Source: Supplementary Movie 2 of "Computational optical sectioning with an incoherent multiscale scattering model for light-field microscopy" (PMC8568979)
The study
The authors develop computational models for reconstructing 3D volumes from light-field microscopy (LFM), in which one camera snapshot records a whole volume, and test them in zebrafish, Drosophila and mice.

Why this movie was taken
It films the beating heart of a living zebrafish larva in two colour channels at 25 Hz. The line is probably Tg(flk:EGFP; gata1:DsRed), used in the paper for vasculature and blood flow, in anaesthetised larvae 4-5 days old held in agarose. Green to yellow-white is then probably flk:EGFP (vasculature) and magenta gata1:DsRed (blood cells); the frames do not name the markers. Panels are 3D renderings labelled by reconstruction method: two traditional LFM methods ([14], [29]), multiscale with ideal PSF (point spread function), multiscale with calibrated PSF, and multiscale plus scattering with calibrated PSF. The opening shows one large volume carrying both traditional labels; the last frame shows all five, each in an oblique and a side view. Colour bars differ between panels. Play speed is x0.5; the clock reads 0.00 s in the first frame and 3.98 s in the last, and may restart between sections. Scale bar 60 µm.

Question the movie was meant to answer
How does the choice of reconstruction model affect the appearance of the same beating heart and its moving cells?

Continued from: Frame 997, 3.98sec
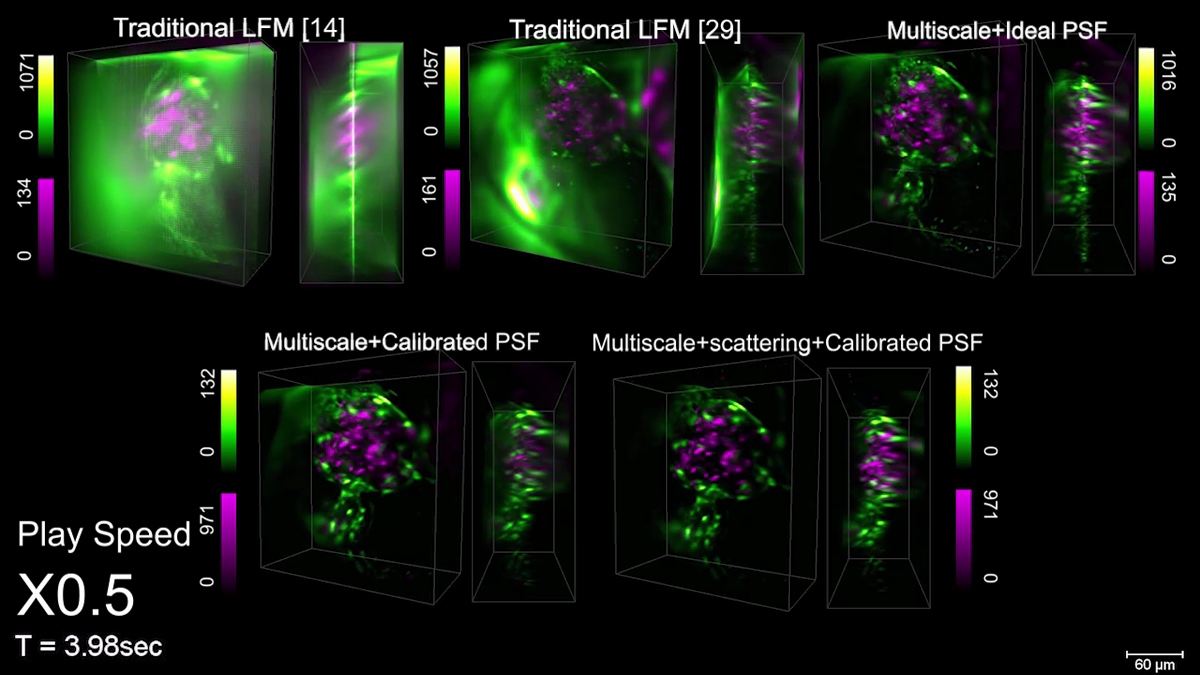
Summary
The larval heart is a two-chambered pump, its probable atrium and ventricle alternating every 0.46 s, about 2.2 beats per second, with beat-to-beat differences of only about 0.01 s. Probable flk:EGFP outlines the endocardium and gata1:DsRed the blood cells; the muscle is unlabelled, so contraction is inferred. Section clocks restart, apparently replaying one recording, so I can combine models but not count replays as extra beats.

The atrium packs with DsRed cells (1.27 s, 1.69 s), then empties in about 0.1 s and refills more slowly. Between 1.83 and 1.95 s, blood thins in the atrium, appears in the EGFP-lined canal and fills the ventricle. The ventricle then narrows to a shrinking core (0.22–0.30 s) while the atrium refills from its probable venous side (0.10–0.22 s), and stays nearly empty for about 0.15 s. No blood visibly returns through the canal, consistent with a shut valve. At 3.98 s the atrium is packed and the ventricle nearly blood-free. Valve leaflets and the outflow route remain unresolved.

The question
The movie answers this partly. The final 0.00 and 3.98 s frames compare all five models at the same instants. Method [14] merges blood into clumps under grid and haze (opening 0.00 s). Method [29] separates finer specks but places strong EGFP glare and DsRed blobs at the volume's edges (3.16 s). The ideal-PSF model removes much of this (1.27 s). Calibration removes the focal-plane streak (0.64 s) and shortens DsRed spots in depth from about 17 to 12 µm, while their width stays near 7–8 µm, about one cell. Scattering removes most of the steady haze beside the atrium (1.69 s). Beat timing survives every model. Without independent ground truth, cleaner does not prove more accurate, and brightness can be compared only between the two calibrated models, which share a colour scale.

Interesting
The atrium contracts as a wave from its venous end: the venous wall bends first, the floor near the canal about 0.04 s later and the opposite wall about 0.06 s later, forming a neck while cells remain near the canal (2.77 and 2.33 s; with scattering, 3.22 s). Starting at the pacemaker region could limit backflow. I am fairly sure of the order, less of its function. Calcium mapping, local pacing and tracking of cells at the inlet would test it.

Ventricular blood reappears as the venous wall starts to bend (1.35 s, 1.83 s; with scattering, 0.44 s). Only a faint trace precedes it, by about one volume, so passive early filling is small if present and atrial contraction does most of the filling. Faster imaging with a myocardial calcium reporter would show whether any blood enters before atrial activation.

The atrial floor descends steadily as the atrium fills and the ventricle contracts (1.59–1.75 s, 0.22–0.30 s), moving further than the ventricular inlet and continuing after the ventricle is empty. Inflow stretching the wall explains most of this; junctional pull could add to it. I am fairly sure of the movement, unsure of the cause. Briefly silencing ventricular contraction optogenetically while the atrium keeps beating should reduce the descent and inflow if pull matters.

